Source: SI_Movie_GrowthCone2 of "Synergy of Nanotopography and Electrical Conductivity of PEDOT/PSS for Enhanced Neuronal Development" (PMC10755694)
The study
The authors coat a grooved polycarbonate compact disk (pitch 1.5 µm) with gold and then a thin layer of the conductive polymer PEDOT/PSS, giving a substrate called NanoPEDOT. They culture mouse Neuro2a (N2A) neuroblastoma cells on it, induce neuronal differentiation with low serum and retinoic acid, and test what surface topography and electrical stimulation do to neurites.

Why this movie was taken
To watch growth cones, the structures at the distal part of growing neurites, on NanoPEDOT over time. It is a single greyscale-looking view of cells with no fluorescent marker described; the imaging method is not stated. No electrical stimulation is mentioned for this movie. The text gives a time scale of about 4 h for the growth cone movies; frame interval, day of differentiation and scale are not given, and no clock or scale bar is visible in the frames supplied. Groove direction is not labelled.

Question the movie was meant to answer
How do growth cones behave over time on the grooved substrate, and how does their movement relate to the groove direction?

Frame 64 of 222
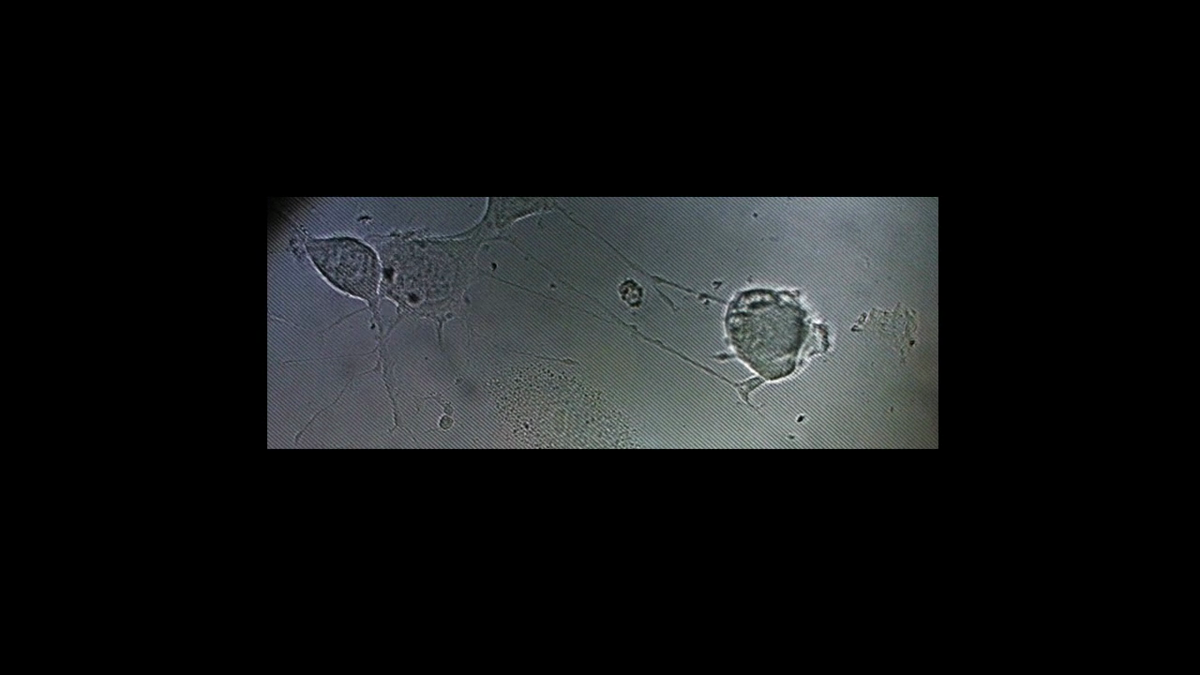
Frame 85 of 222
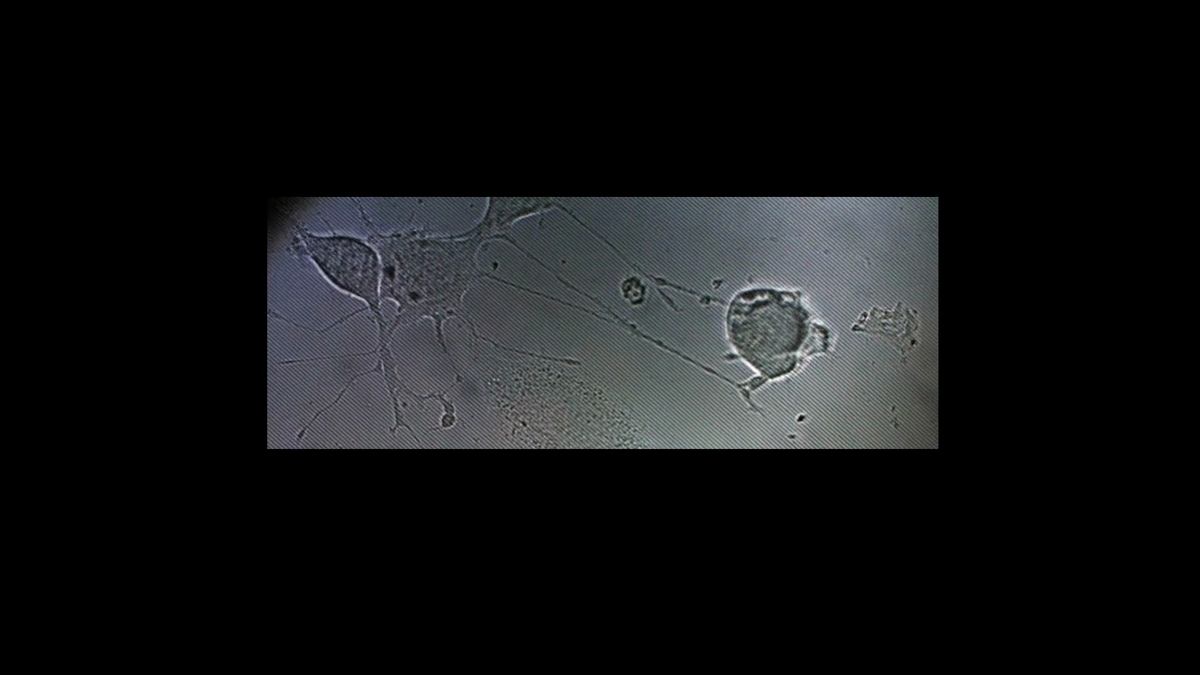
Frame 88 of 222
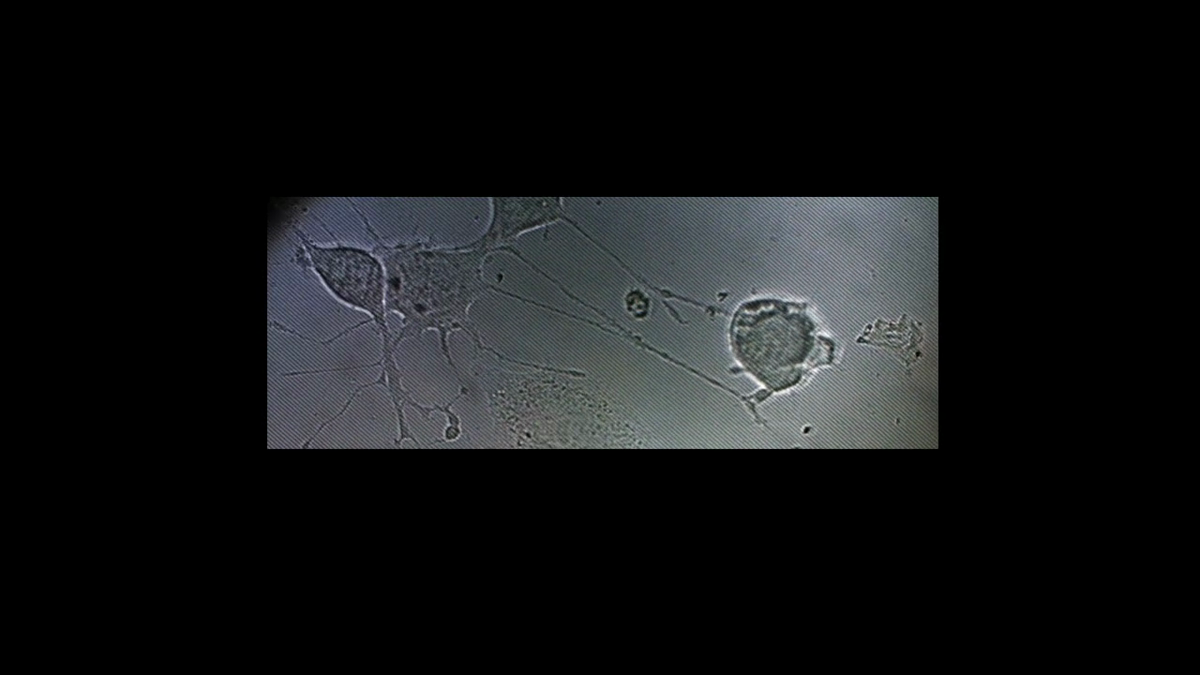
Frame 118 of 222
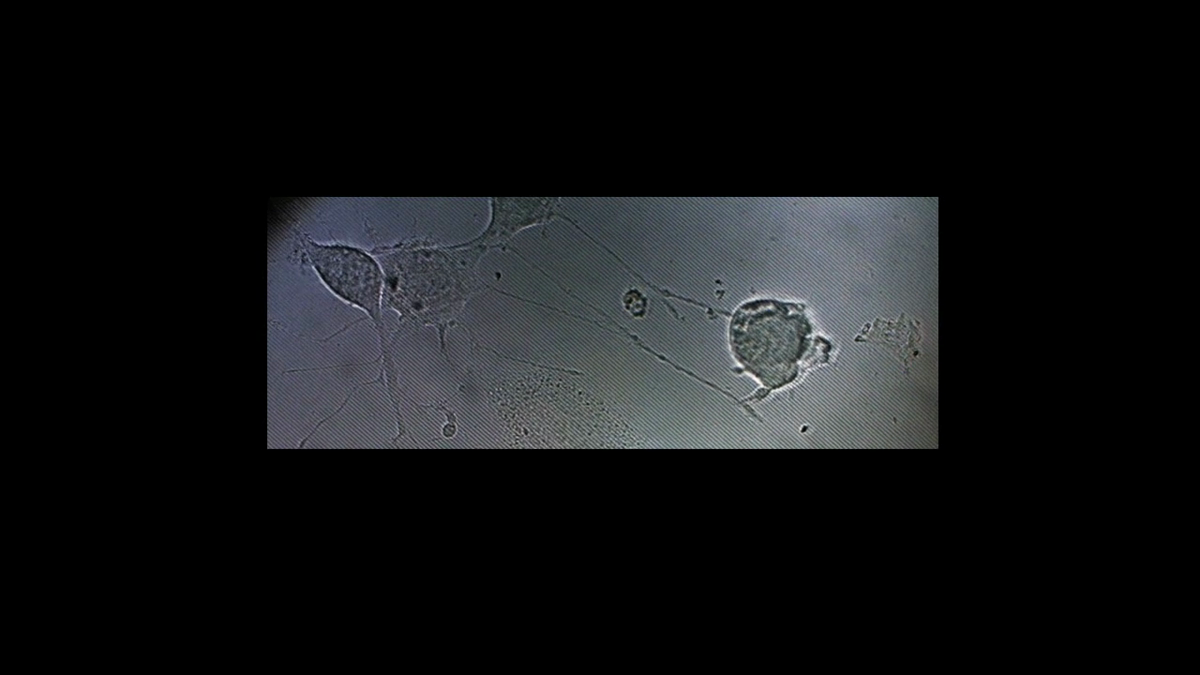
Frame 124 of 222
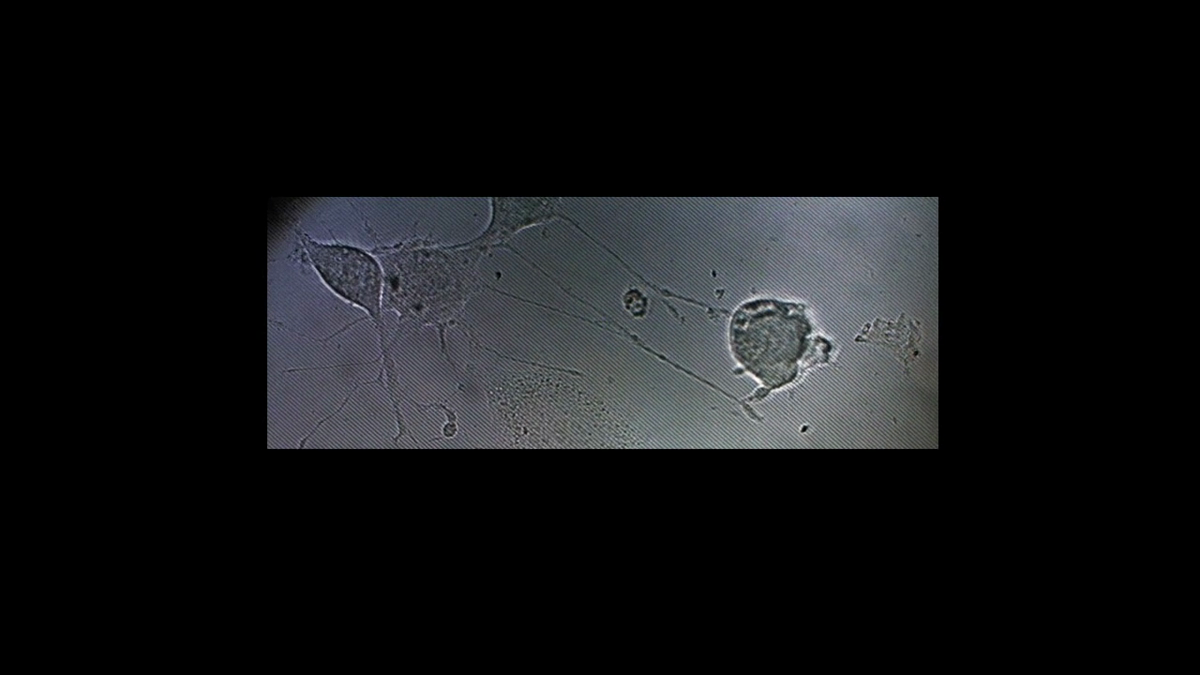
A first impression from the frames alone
A sweeping tip becomes a single process held along the grooves. The foot first opens into a web whose fine processes swing across the grooves. The fork then closes, and from about frames 106-118 one slim spindle lies nearly along the lines until the end. In other work, aligned filopodia are stabilised and unaligned ones withdrawn. If that applies here, this is the clearest groove-related event in the movie, and it happens without net advance, so orientation may be selected separately from growth. The tip may instead line up with tension in the lower shaft, which pulls in a broadly similar direction, and only one tip shows it.

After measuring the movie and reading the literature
Sweeping nerve-cell tip settles near groove direction
In one movie, one growing nerve-cell tip waves fine feelers in many directions and then rests as a slim process about 5 degrees from the groove direction, but its groove-aligned feelers did not outlast the others, and what turned it is untested.

The tests that would show a cause (cutting the bridge or shaft, flat or rotated grooves, an actin reporter) cannot be run here. The one selection test that could be run found no advantage for aligned processes. What follows is one tip in one movie.

The event is real. Beyond the round cell's lower foot, a tip sends fine processes in many directions, then rests as one slim spindle until the end. Only 74 pictures are distinct. The grooves run at 41.6 degrees and move mostly with the specimen. The stalk turns from roughly 61-66 degrees to 54-55, then 50-51 at fork closure, then 45-48, with and without groove removal. It ends 4-5 degrees from the grooves and 15-18 from the shaft.

From frame 77 the tip stays within about 3 pixels, while the shaft-stalk junction moves about 9 pixels (4 um) and the stalk shortens. So the later part of the turn is a shift of the base about a nearly still tip. Before frame 77 I cannot say this. Meanwhile the bridge to the round cell loses dark material. Which force acts was not measured.

Lifetimes do not depend on angle in this sample: 3.0 pictures for 6 aligned events, 2.9 for 13 others, permutation p 0.76-1.0. The longest process pointed far from the grooves (8 pictures against 6), both were lost together, and off-axis processes returned at frames 152-170. The detector gives some false short events, and a moderate bias is not excluded. Two of three measured off-groove neurites also persisted; the third was too faint to count.

Several measurements weaken a groove effect on the final angle. The second spindle, on the upper shaft, drifts from 46-47 to 50-52 degrees, away from the grooves. The whole-spindle fit passes through the groove angle to 37. On the other side, cones in both other movies rest near their own grooves (one measured, one by eye). The turn itself was shown in neither.

The paper already describes trial-and-error scanning over at least 180 degrees and credits tension along the pattern. None of Figures 1-5 shows this tip over time, and no supplementary tracking exists. Scanning followed by alignment was shown with actin imaging on line patterns in PMC3012734. This is a new case of a known kind. The remainder, a turn without advance or lifetime advantage, rests on one event.

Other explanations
1. Groove selection (aligned processes stabilised, others withdrawn): about 25%. For: resting angle, step at fork closure, published behaviour on line patterns. Against: lifetimes 3.0 v 2.9 pictures, p 0.76-1.0; the longest process was unaligned (8 v 6 pictures) and both vanished together at about 98-101; off-axis processes recur at 152-170. The aligned spindle itself does persist, and 6 aligned events cannot exclude a moderate bias.
2. Mechanics only (shaft and bridge pull, grooves irrelevant): about 23%. For: junction moves about 9 px while the tip stays nearly still after frame 77; bridge shrinks. Against: cones in the two other movies also rest near their own groove direction. Force is not measured.
3. Artefact of drift or of groove removal: about 2%. The turn survives registration and appears with and without groove removal.
Off-groove direction alone does not cause withdrawal: of 3 off-groove neurites measured, 2 persist (-43 deg in 62/74 pictures, 13 deg in 73/74; empty control 0/74); the third was too faint (15/74) to count.

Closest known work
Nearest: PMC3012734 (opened, passages read). On nanometric laminin-coated line patterns with F-actin imaging, non-aligned filopodia scan back and forth for 5-10 min and retract, aligned ones last for hours, and neurites off the lines scan until they align (its Movie S5). Same: scanning, then one aligned process. Differs, and all that is left as new: one stalk turning without net advance on PEDOT/PSS, with no lifetime difference between its fine processes in a small sample without actin marking.
PMC3735603 (opened, passages read): stress model of PC12 growth cones on nanogratings; uses the same aligned/non-aligned classes; no turn of this kind in the passages read.
PMC5478281 (opened, passages read): axon shafts zip and unzip as adhesion competes with tension, with moving Y junctions; no grooves.
PMC10491164 (not opened; opening of abstract only): growth cones on microtopography.

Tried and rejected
My first draft said the tip was fixed throughout and the base moved 13 px. Both were too strong: the x-at-row-222 value came from a fitted line, and row 206 lies above the junction late in the movie. A check replaces them. Also rejected: treating 222 frames as independent; junction positions in early frames, where the tip is a rounded blob (a check crashed, a check repeated); whole-process PCA in frames 41-59, pulled by long fine processes; retraction of the round cell as cause, because its rim shows no clean step at fork closure.

